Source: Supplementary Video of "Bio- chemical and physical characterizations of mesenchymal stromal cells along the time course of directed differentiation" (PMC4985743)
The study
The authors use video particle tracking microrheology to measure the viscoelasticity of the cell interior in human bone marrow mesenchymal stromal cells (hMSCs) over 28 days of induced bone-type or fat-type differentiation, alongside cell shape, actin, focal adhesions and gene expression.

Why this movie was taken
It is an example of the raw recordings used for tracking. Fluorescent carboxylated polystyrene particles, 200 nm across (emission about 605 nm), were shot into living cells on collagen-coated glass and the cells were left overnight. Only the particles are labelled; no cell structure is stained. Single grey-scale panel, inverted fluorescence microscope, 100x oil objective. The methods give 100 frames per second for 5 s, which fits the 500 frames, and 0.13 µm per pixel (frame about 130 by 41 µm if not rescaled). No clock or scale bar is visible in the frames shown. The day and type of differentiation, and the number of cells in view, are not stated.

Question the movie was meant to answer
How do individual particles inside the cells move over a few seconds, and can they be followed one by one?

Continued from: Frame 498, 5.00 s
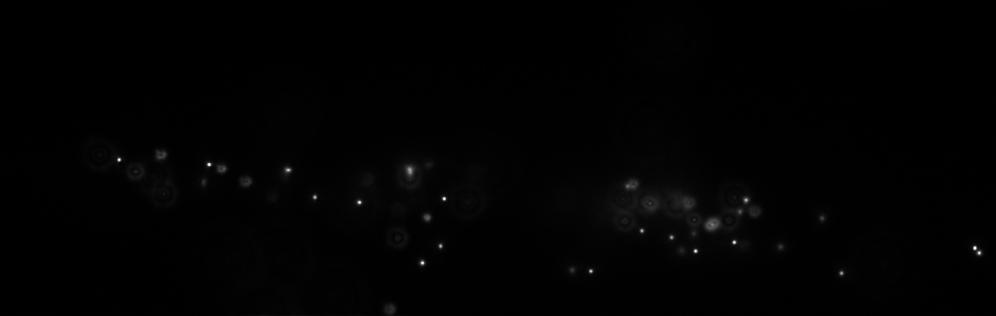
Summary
The particles serve as passive probes. If one sits in cytoplasm, thermal energy jiggles it, the cytoskeletal mesh holds it back, and motors may add pulls. Over 5 s most sharp particles stayed within about 0.2 µm of their start, whereas free 200 nm particles in water would typically wander about 5 µm per axis. Over about a second the typical sharp particle is some 3000 times less mobile than in water, similar to the 2400-fold viscosity reported for bombarded beads in 3T3 fibroblasts (PMC2737638).

Several went farther. A dim one between the denser group and the far pair moved about 1.2 µm, a third of it by 0.87 s. The outermost sharp particle of the left group moved about 0.5 µm, nearly all after 2.7 s. One just below the elongated body crept about 0.35 µm, mainly from 1.2 to 3.2 s, then held. A sharp particle beside the small ringed neighbour slid nearly 0.3 µm by 0.8 s, returned partway by 1.2 s, and slid back past its start after 4.2 s. The far pair stepped together by about 0.1 µm at 1.7 s. Shared stage drift stayed within about 0.04 µm; brief shared focus shifts recurred.

A freely diffusing particle below the left group, probably in medium, hovered at the frame edge until about 2.0 s. A glow returned there at 3.3 s, and that particle or another entered sharply at about 4.05 s.

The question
Largely yes for particles that are sharp and separated. They keep their identities throughout, and their positions can be followed to roughly 0.01 µm, well below their movements. Most show restrained jiggling whose spread grows more slowly than free diffusion; a few make sustained runs, one jitters in a looser cage, and one or two diffuse freely. The far pair stays resolved. Crowded or defocused particles are harder, and the free one cannot be followed throughout. Without cell outlines, the movie cannot separate caging inside cells from adhesion, so it does not by itself yield cytoplasmic viscoelastic values.

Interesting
First, the dim particle runs toward the denser group, pauses from about 0.9 s, steps back at 1.7 s, then resumes from about 2 s on a bent course. Its spread and that of the outermost left particle grow faster than free diffusion. In 3T3 fibroblasts endocytosed beads behave this way on average and bombarded beads do not (PMC2737638), so it could ride in a vesicle pulled by motors, but dragged mesh or weak attachment outside a cell also fits. The displacement is fairly certain, the cause is not. Endosome and membrane labels, with nocodazole to remove microtubules, would test this.

Second, the far pair's sudden joint step coincides with the dim particle's backward move, while the left group's sharp particles do not step. A connected stretch of cell may have been tugged or released, or loosely attached particles disturbed. I am confident of the motion, not the cause. Imaging with membrane and actin labels, with and without blebbistatin, alongside particles fixed to glass, would help.

Third, the isolated sharp particle nearest the far pair jumps about 0.04 µm per frame, several times more than the others, yet its spread nearly levels off within about 0.2 s at roughly 0.05 µm per axis. It looks like a particle in a roomy cage or on a short tether, which a cell outline would help to decide. The elongated body also broadens over the movie while some neighbours do not, so it may be moving in depth; calibrated three-dimensional tracking would test it.

